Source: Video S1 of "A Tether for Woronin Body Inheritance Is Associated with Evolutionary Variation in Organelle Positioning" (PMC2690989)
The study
The authors work on Woronin bodies, dense-core organelles derived from peroxisomes that plug the pores in the cross-walls (septa) of filamentous Ascomycete fungi after wounding. Working mainly in Neurospora crassa, they ask how these organelles are positioned in the hypha, and they compare species.

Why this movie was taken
It gives a view of a living hypha of Sordaria fimicola, a close relative of Neurospora, about 0.5 cm behind the growth front. No mutation or treatment is mentioned. It is a single greyscale panel that looks like transmitted light, with no fluorescent marker; the exact optics are not stated for this movie. The field includes a septum, which has a pore. Two black arrows drawn on the frames mark Woronin bodies. There are 50 frames, about 0.2 s apart, and the printed clock runs from 00.000 to 09.808 (seconds). Scale bar 10 µm. The direction of the hyphal tip is not marked.

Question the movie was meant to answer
Over about 10 s, how do the hyphal contents on both sides of the septum, and the arrowed Woronin bodies, behave?

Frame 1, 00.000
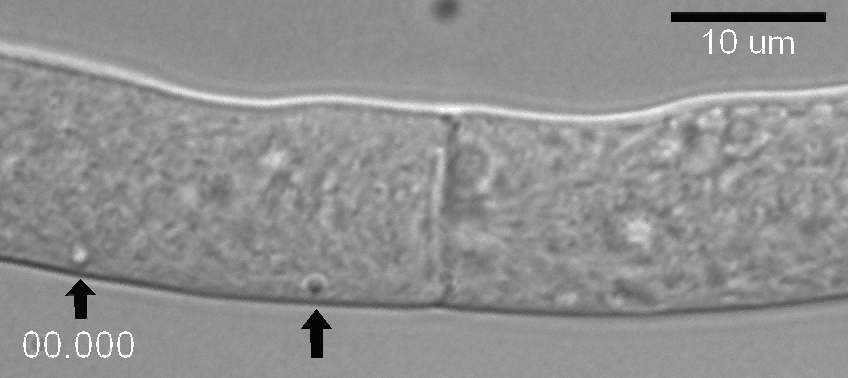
This hypha of *Sordaria* is a pressurised tube of shared cytoplasm, about 13 µm wide here and divided by a septum. The septum's pore normally lets cytoplasm and organelles pass between compartments, so the colony can supply its distant growing tips by bulk flow. The same opening is a liability, because a cut would drain neighbouring compartments. Woronin bodies provide the safeguard: in Neurospora their dense cores are built of self-assembled HEX-1 protein, and after wounding they plug the pore. An organelle kept for emergencies must stay available without being swept away or blocking normal traffic, and the movie tests how it behaves beside moving contents.

The hypha looks intact, with smooth walls and granular cytoplasm filling both compartments. The septum crosses its full width, but its pore is not clearly resolved. Both arrowed Woronin bodies lie against the lateral wall in the same compartment, roughly 8 and 23 µm from the septum, so neither sits at the pore. One looks bright and the other dark with a pale rim, probably from different focal depths. Across the septum, rounded bodies, probably vacuoles or nuclei, lie among finer organelles. The wall-side position suggests cortical anchoring, as in Neurospora, but one frame cannot show whether anything is flowing or held.

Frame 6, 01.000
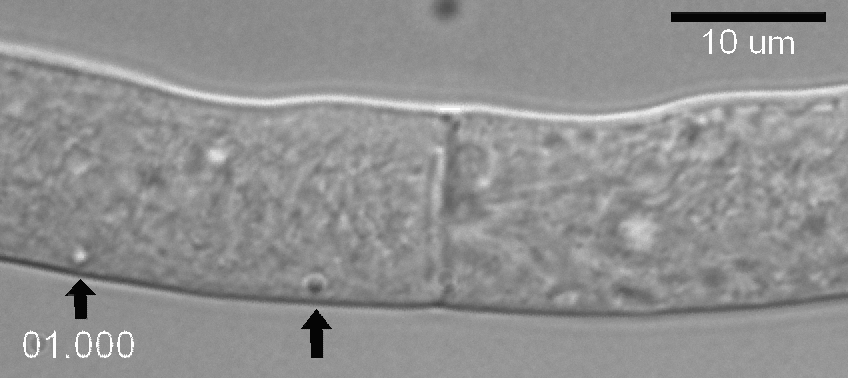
The cytoplasm is streaming past Woronin bodies that stay where they are. In the arrowed compartment a bright inclusion travels about 4 µm away from the septum in one second, and a dark patch deeper in the compartment keeps pace with it. Such shared, steady movement fits bulk flow, probably driven by a pressure difference along the hypha, better than motors hauling single organelles. If flow here runs tipward, as is usual in Neurospora, the tip lies beyond the arrowed compartment.

Across the septum, fine streaks converge on its middle, as expected if contents funnel into a central pore, where they must speed up sharply. A rounded body tucked beside the septum stays put, probably sheltered from the stream, and a larger bright body farther back also barely moves, so not everything is carried.

Both Woronin bodies hold position against the wall. Slow flow near the wall could contribute, but the lack of any drift favours tethering to the cortex.

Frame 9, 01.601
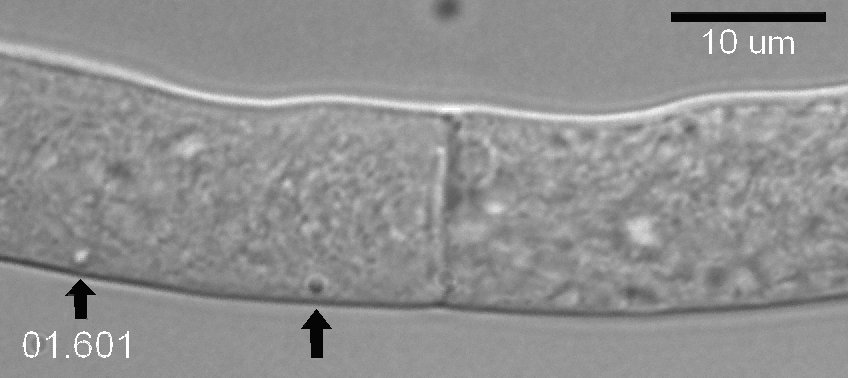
The bulk flow is slowing, and both sides of the septum show it. In the arrowed compartment, the bright inclusion and the dark patch still drift together away from the septum, about 2 µm in 0.6 s, but the stream's pace falls from about 4.2 to 3 µm/s. Contents more than 10 µm upstream of the septum lose speed at the same time and by the same amount, so a weaker shared stream explains this better than separate motors letting go.

Across the septum, the streaks converging on its middle give way to distinct granules and a bright body about 3 µm from it. The streaks were therefore probably fast organelles smeared during the exposure, and the sharper granules suggest slower passage toward the pore. A smaller pressure difference or a brief partial obstruction of the pore could cause this; the frames do not separate them.

Both Woronin bodies stay at the wall whether the stream is faster or slower, which further supports cortical tethering.

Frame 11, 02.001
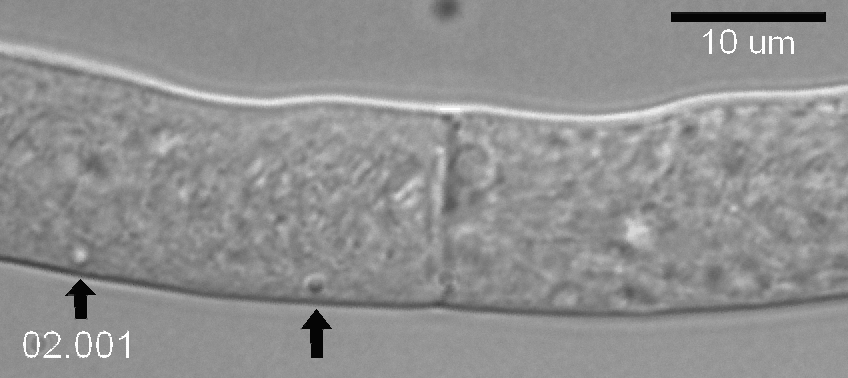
The stream has picked up again, so the slowdown was a brief dip in flow. In the arrowed compartment, the bright inclusion and the dark patch move together about 1.6 µm farther from the septum in 0.4 s, roughly 4 µm/s, with the second step slightly longer. Their shared recovery again points to bulk flow rather than separate motors.

At the septum, the bright body about 3 µm upstream hardly moves at first, then is gone 0.2 s later as streaks return across that side. Bright, slanted streaks appear just beyond the septum at the same moment. The body may have shot through the pore, but its passage was not captured. Brief crowding that cleared could explain the dip and recovery, as could changing pressure.

The rounded body beside the septum and the larger bright body farther back are still largely bypassed. Both Woronin bodies remain at the wall as the stream accelerates, with no change in position or contrast, so the stronger flow does not visibly pull on them.

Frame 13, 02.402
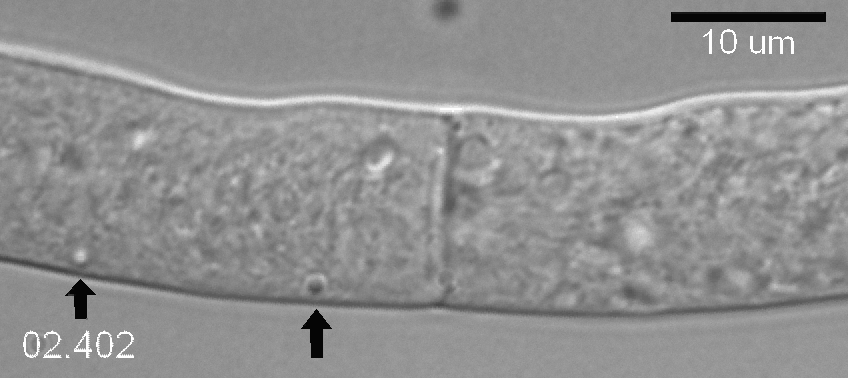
The stream is still carrying material away from the septum, and a body near the pore shows how that flow spreads out. The slanted streaks just past the septum resolve into a rounded, bright-edged body about 2 µm across, probably a nucleus or small vacuole. It moves away from the septum and toward the side wall opposite the Woronin bodies, about 2 µm in the first 0.2 s and 1 µm in the next. Such slowing is expected when a narrow jet from a pore opens into a wide compartment. This strengthens the idea that a body had just come through, though the crossing itself remains unseen.

Farther downstream, the bright inclusion and dark patch each advance about 1.6 µm in 0.4 s, so bulk flow there holds near 4 µm/s. The ring-shaped body upstream shifts about 0.7 µm along the septum toward its side wall, so it lies outside the direct inflow but is not fixed. Both Woronin bodies hold position at the wall, the nearer one within about 6 µm of the slowing body, as expected if they are tethered outside the jet's path.

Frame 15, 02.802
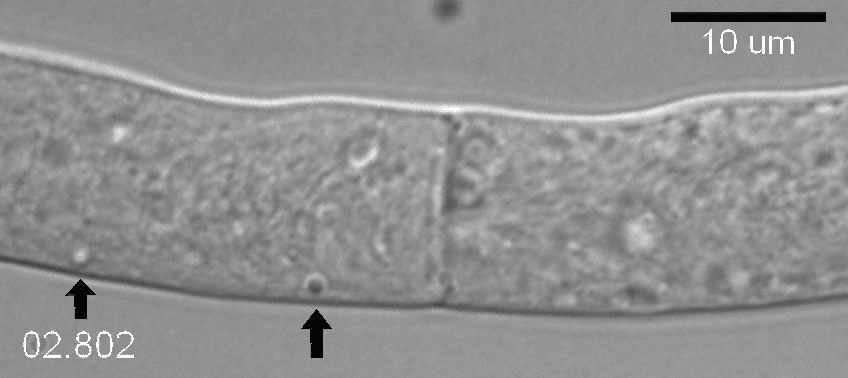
The stream dips again and recovers, and the dip reaches across the septum. In the arrowed compartment, the bright inclusion, the dark patch and the rounded body nearer the septum all take a short step away from it, about 0.3–0.5 µm, then a longer one of about 0.6–1 µm. Contents more than 10 µm upstream take the same short and long steps, so the flow through the whole visible hypha faltered. The rounded body has lost its early jet speed and now moves roughly with the bulk.

With the recovery, a curved, bright-edged body and a smaller ring become visible about 4 and 8 µm past the septum. Cargo briefly crowding the pore fits this dip, although neither crossing is seen and changing pressure remains possible.

Beside the septum upstream, the ring-shaped body moves about 0.5 µm away from the septum, against the stream, and a second rounded outline appears next to it, near the septum's middle. Finer contents along the same side wall also creep away from the septum, below 1 µm/s. Together they suggest a weak return eddy beside the inflow.

Both Woronin bodies stay put through this stop-and-go flow, as tethering predicts.

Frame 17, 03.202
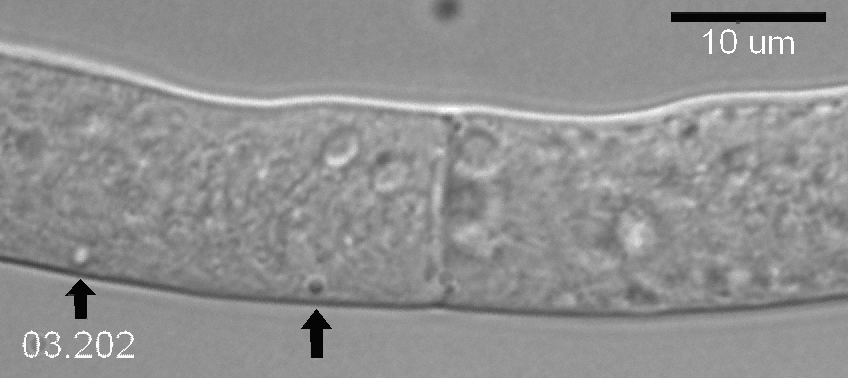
The stream runs steadily away from the septum, and the pore seems to have delivered another large organelle. A pale-rimmed oval body about 2 µm across, probably a nucleus or small vacuole, is now about 3.5 µm past the septum, where only faint slanted streaks were visible 0.2 s earlier. It probably came through the pore, but the crossing was not captured. In Neurospora, nuclei can deform to squeeze through septal pores. Upstream, the dark-centred outline beside the septum's middle blurs but is still there, so the new body need not be that one.

The older rounded body advances about 0.7 µm in each 0.2 s step, and the dark patch far downstream keeps a similar pace, roughly 4 µm/s, as shared bulk flow predicts. Upstream, the converging streaks give way to granules and a bright patch near the septum's middle, so inflow may be about to dip again.

Both Woronin bodies stay at the wall as the new cargo arrives.

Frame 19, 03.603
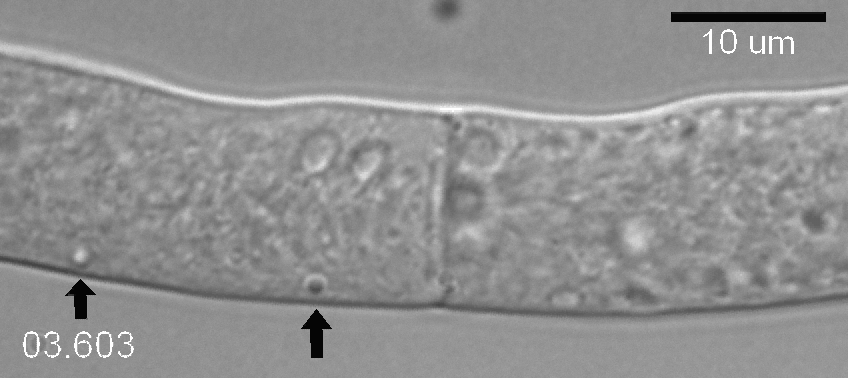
The stream keeps a nearly steady pace and now gives a closer test of how the Woronin bodies are held. A small bright granule passes about 3 µm from the nearer Woronin body, on its side facing the hypha's centre, at roughly 3.5 µm/s, while the body itself stays at the wall. Slower flow right beside the wall could still help, but the absence of drift again favours cortical tethering.

The older rounded organelle and the distant dark patch travel at about the same speed as the granule, so bulk flow carries cargo of very different sizes. The newer organelle moves slightly faster and veers toward the side wall opposite the Woronin bodies, following its predecessor, as expected in a jet spreading from the pore.

The dip I suggested was coming did not appear. Streaks still converge on the septum, where a dark-centred body and the ring-shaped body linger, probably sheltered from the inflow. Farther upstream, a dark, rounded body, perhaps a vacuole, has come into view and drifts toward the septum.

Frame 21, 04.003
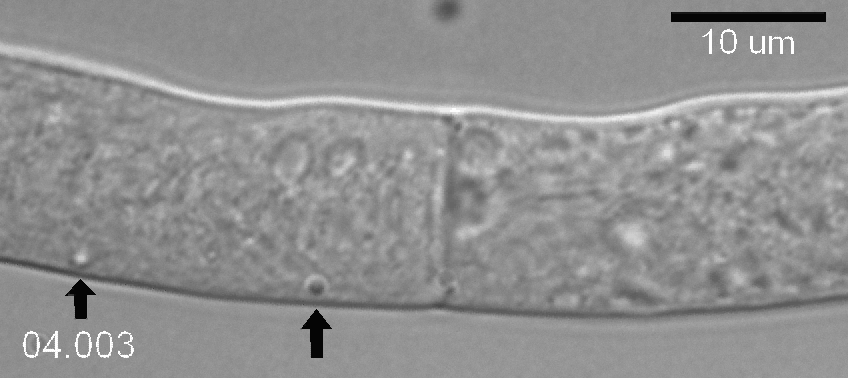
The stream keeps a steady pace, and the newer organelle has now settled into it. Over 0.4 s, both rounded organelles past the septum move about 1.6 µm farther away, roughly 4 µm/s, and their spacing hardly changes. The newer one has lost its extra speed, as its predecessor did, which supports a jet that slows once it spreads across the compartment.

Upstream, fine, nearly straight streaks lengthen toward the septum's middle, probably organelles smeared as they speed up on approach to the pore. The dark-centred body lies where these streaks converge. I called it sheltered, but it may instead sit at the pore's edge or at another depth; it does not visibly slow the flow. The large bright body farther back barely creeps, while the dark rounded body upstream disappears from view within 0.2 s, either swept along or out of focus.

Both Woronin bodies stay at the wall throughout, as tethering predicts.

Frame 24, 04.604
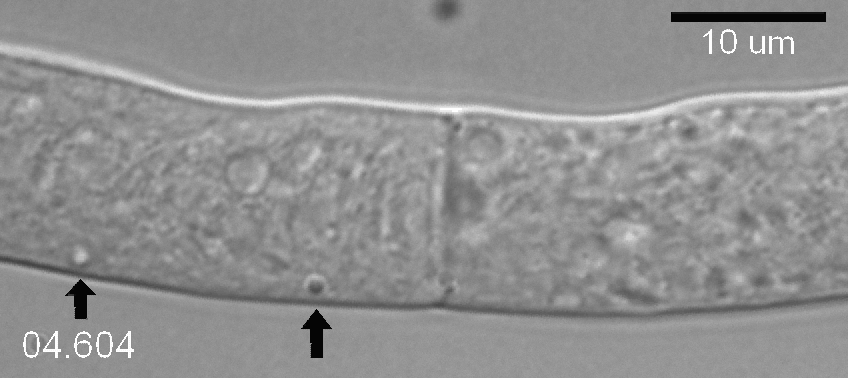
The stream dips briefly and recovers, and its speed varies across the hypha. In the middle step, contents on both sides of the septum slow from about 4 to roughly 2.5–3 µm/s, then regain their pace, so the driving flow faltered again. Over the full 0.6 s the older rounded organelle travels about 2.8 µm while moving nearer the hypha's midline, whereas the newer one, closer to the side wall, covers about 2.2 µm, so the gap between them widens. The small granule on the Woronin-body side also lags, at about 3.5 µm/s. This fits pressure-driven flow, fastest near the centre and slowed by the walls. The older organelle goes from oval to nearly round, either relaxing or turning in the stream.

Upstream, the converging streaks fade into granules as the flow dips, and the dark-centred body blurs to a dark patch at the septum. The streaks stay faint after the cargo has sped up again, so they are only a rough guide to speed; a change in which organelles are in focus may contribute.

Both Woronin bodies remain at the wall. Wall drag would slow a free body, but the complete lack of drift still favours tethering.

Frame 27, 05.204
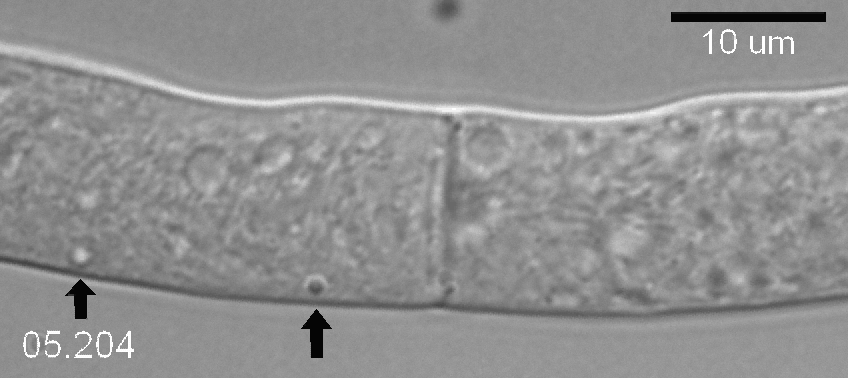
The stream keeps running away from the septum, again faster toward the hypha's midline. The older rounded organelle travels about 2.6 µm in 0.6 s while the newer one, nearer the side wall, covers about 2.1 µm, so their gap widens further, as wall drag predicts. Both take a slightly shorter middle step, and so do a small granule and contents upstream of the septum, so the flow falters slightly as a whole.

A third rounded body comes into view about 5 µm past the septum, near the same side wall the earlier two approached. Its crossing is unseen. Finer contents just past the septum fan out toward both side walls from its middle, so the jet spreads both ways, and the repeated route of these large bodies may be chance or reflect where they enter the pore.

Upstream, streaks again converge on the septum, yet the ring-shaped body and two dark bodies near the wall hardly move, so fast inflow coexists with sheltered or anchored contents. The granule passes the nearer Woronin body about 3.5 µm away; neither Woronin body drifts, consistent with tethering.

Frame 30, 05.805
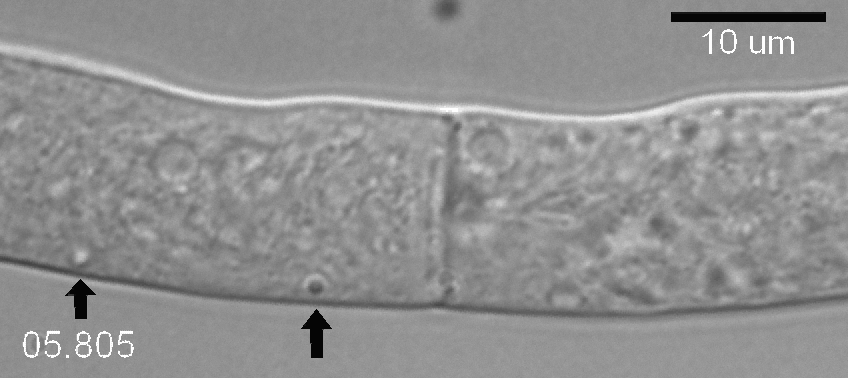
The stream falters again, a dip shared by both sides of the septum. The older rounded organelle moves about 0.6 and then 0.8 µm away from the septum, but only about 0.4 µm in the last 0.2 s. A small granule nearer the Woronin-body side slows similarly, and contents more than 10 µm upstream of the septum also drop to about half their pace. The driving flow therefore weakened along the whole visible hypha, by a pressure change or partial obstruction of the pore; contents on both sides should slow together in either case.

Upstream, slanted, elongated outlines become prominent, and a narrow, bright-edged profile about 4 µm long now points at the septum's middle. Converging flow could stretch a soft organelle this way, so the streaks I attributed to exposure smear may partly be real elongated organelles. Their prominence during a dip makes them a poor gauge of speed. The large, bright, slow body behind them loses its compact outline, through deformation, entrainment or a focus change.

Both Woronin bodies stay at the wall through another change of speed, again favouring tethering.

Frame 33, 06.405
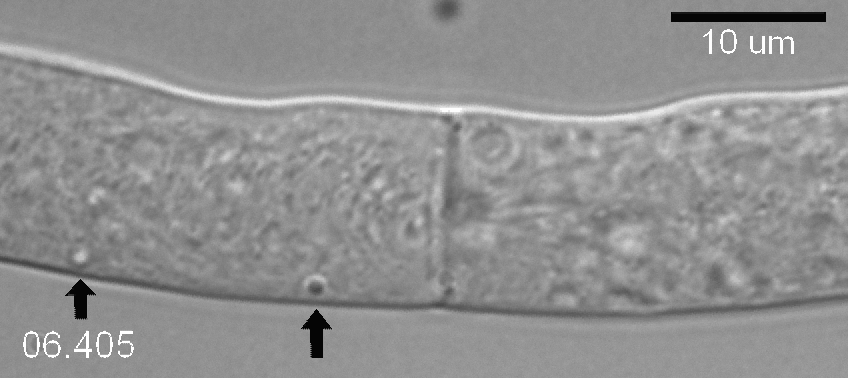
The stream recovers from the dip, though not quite to its fastest pace. In the arrowed compartment, the older rounded organelle and a granule behind it move about 0.6–0.8 µm farther from the septum in each 0.2 s step, roughly 3.5 µm/s. The organelle's outline fades, probably because it leaves focus, while the granule stays visible.

Just past the septum, curved profiles and a small bright-edged body become prominent, forming arcs around the septum's middle. Upstream, streaks point straight at that middle. This contrast fits flow through a pore: converging, accelerating flow aligns elongated or soft organelles along the stream, whereas a spreading, slowing jet tends to turn them across it. Mitochondria are possible candidates, but nothing here identifies them.

The large bright body upstream regains a compact outline and still only creeps toward the septum, so its earlier loss of shape was probably a focus change or brief distortion, not entrainment. The ring-shaped body beside the septum remains sheltered. Both Woronin bodies hold their places at the wall as flow recovers, again favouring tethering.

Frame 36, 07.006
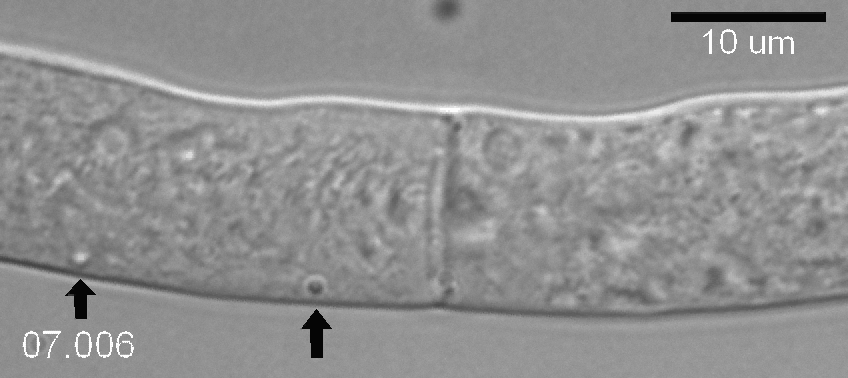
The stream keeps carrying cargo away from the septum. A small body just past the pore appears to move about 1.2, 1.0 and then 0.8 µm in successive 0.2 s steps, slowing as expected when a jet spreads. It veers toward the wall bearing the Woronin bodies, unlike the earlier rounded bodies, as expected if the jet spreads to both sides.

Farther downstream, a rounded organelle, probably the older one followed earlier, sharpens into a clear ring. It and a bright granule each travel about 2.2 µm in 0.6 s, with no clear dip. The granule becomes a bent, elongated profile, perhaps a flexible organelle turning or bending in the stream.

Upstream, the straight streaks at the septum's middle fade without a matching halt downstream, again making them a poor speed gauge. The ring-shaped body beside the septum moves about 0.6 µm away from it, against the stream, and finer contents along the same side wall go the same way at under 1 µm/s. This again points to a weak return eddy.

The granule passes the farther Woronin body 4–5 µm away, yet neither Woronin body drifts. Tethering remains the better explanation, although flow nearer the wall is slower.

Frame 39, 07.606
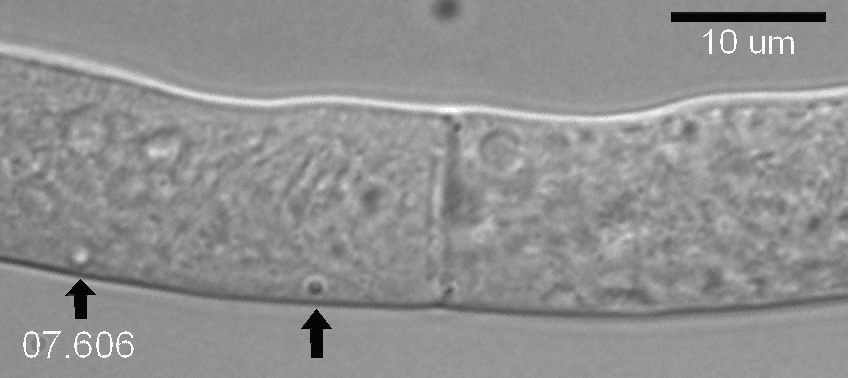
The stream slows for about 0.4 s and then recovers. Across the arrowed compartment, contents move away from the septum by only about 0.5 µm in each of the first two 0.2 s steps, then by about 0.8 µm. Far downstream, the ring-shaped organelle and a bright body trailing it both move at a reduced pace, and contents well upstream of the septum slow and recover with them. Unlike organelles on both sides sharing this falter points again to the driving flow rather than to separate motors. The bright body now shows a pale, rounded outline, so the bright spot may be part of a larger organelle, perhaps a vacuole.

Just past the septum, a dark, rounded body, about 1 µm across and of unknown identity, becomes distinct and moves about 0.9 µm in the last 0.2 s. Beyond it, slanted profiles lengthen into a nearly parallel set lying obliquely across the stream, which supports a spreading jet turning elongated contents.

Upstream, the ring beside the septum sharpens without shifting. Both Woronin bodies show no detectable drift through the dip and recovery, consistent with cortical tethering.

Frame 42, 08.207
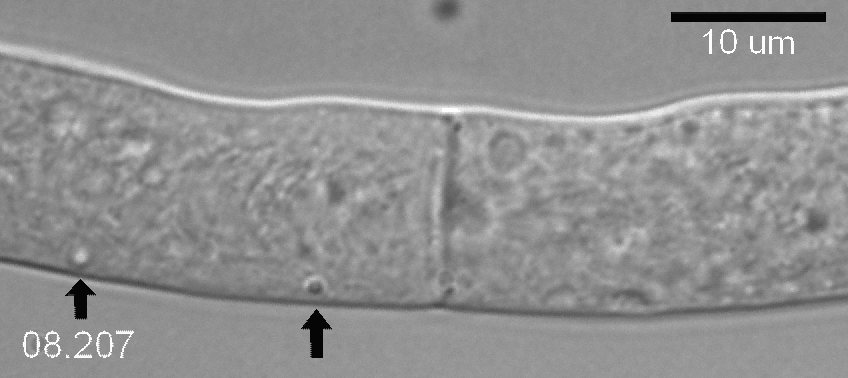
The stream falters briefly and recovers, this time carrying cargo close past a Woronin body. In the arrowed compartment, the dark body near the midline advances about 0.6 µm, then 1.0 and 0.8 µm. A small granule nearer the wall and the bright body far downstream also begin with a short step, pointing again to shared flow. The granule passes within about 2.5 µm of the nearer Woronin body, which shows no drift. Even at the body's own distance from the wall, fine cytoplasm on either side of it creeps past at roughly 1 µm/s. A loose body should therefore have moved visibly, which strengthens the case for tethering.

The slanted profiles travel downstream with their midline ends leading and their wall ends trailing, so faster central flow probably shears them, besides any turning by the jet.

Upstream, a dark, rounded body approaches the septum at nearly 5 µm/s. The ring shifts another 0.5 µm or so away from the septum, against the stream, as a weak eddy beside the inflow would carry it.

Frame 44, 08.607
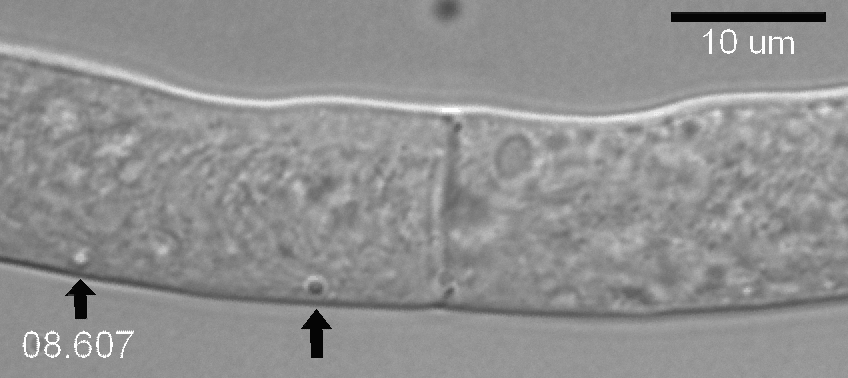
The ring-shaped organelle upstream keeps moving against the main stream. It travels another 0.5 µm or so away from the septum and slightly inward from the side wall, while cargo past the septum still flows the opposite way. Finer contents along that wall have drifted the same way as the ring, so an eddy beside the inflow explains its retreat better than a motor hauling one organelle. In Neurospora, such eddies form upstream of septal pores and can hold nuclei there. The ring could be a nucleus or a vacuole. Its outline sharpens and looks more oval, probably from tilting or moving in depth.

In the arrowed compartment the stream runs without a dip. Bright profiles near the midline move about 0.8 µm in each 0.2 s step, whereas the small dark granule nearer the wall covers about 0.6 µm, consistent with wall drag. That granule has now passed the nearer Woronin body. Neither Woronin body follows the flow, again favouring cortical tethering.

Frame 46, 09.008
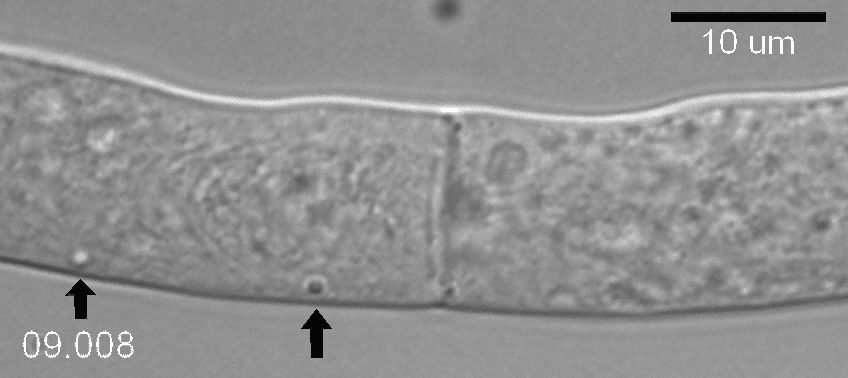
The ring-shaped organelle upstream has reversed: after retreating from the septum, it now moves about 0.5 µm back toward it while continuing inward from the side wall. Since the start it has gone out toward the side wall, away from the septum, inward, and now back, which is most of a loop. A weak eddy beside the converging inflow predicts this path, and steady motor transport does not. Its outline narrows and looks creased, probably because it tilts or deforms.

In the arrowed compartment, flow continues without a clear halt. Contents now form nested arcs bowed away from the septum, with midline parts leading and both flanks trailing, as expected when faster central flow shears the cytoplasm. The dark granule on the Woronin-body side moves about 1.8 µm in 0.4 s, but the bright body far downstream covers only about 1 µm, perhaps slowed by its neighbours or the wall.

Neither Woronin body drifts, consistent with cortical tethering.

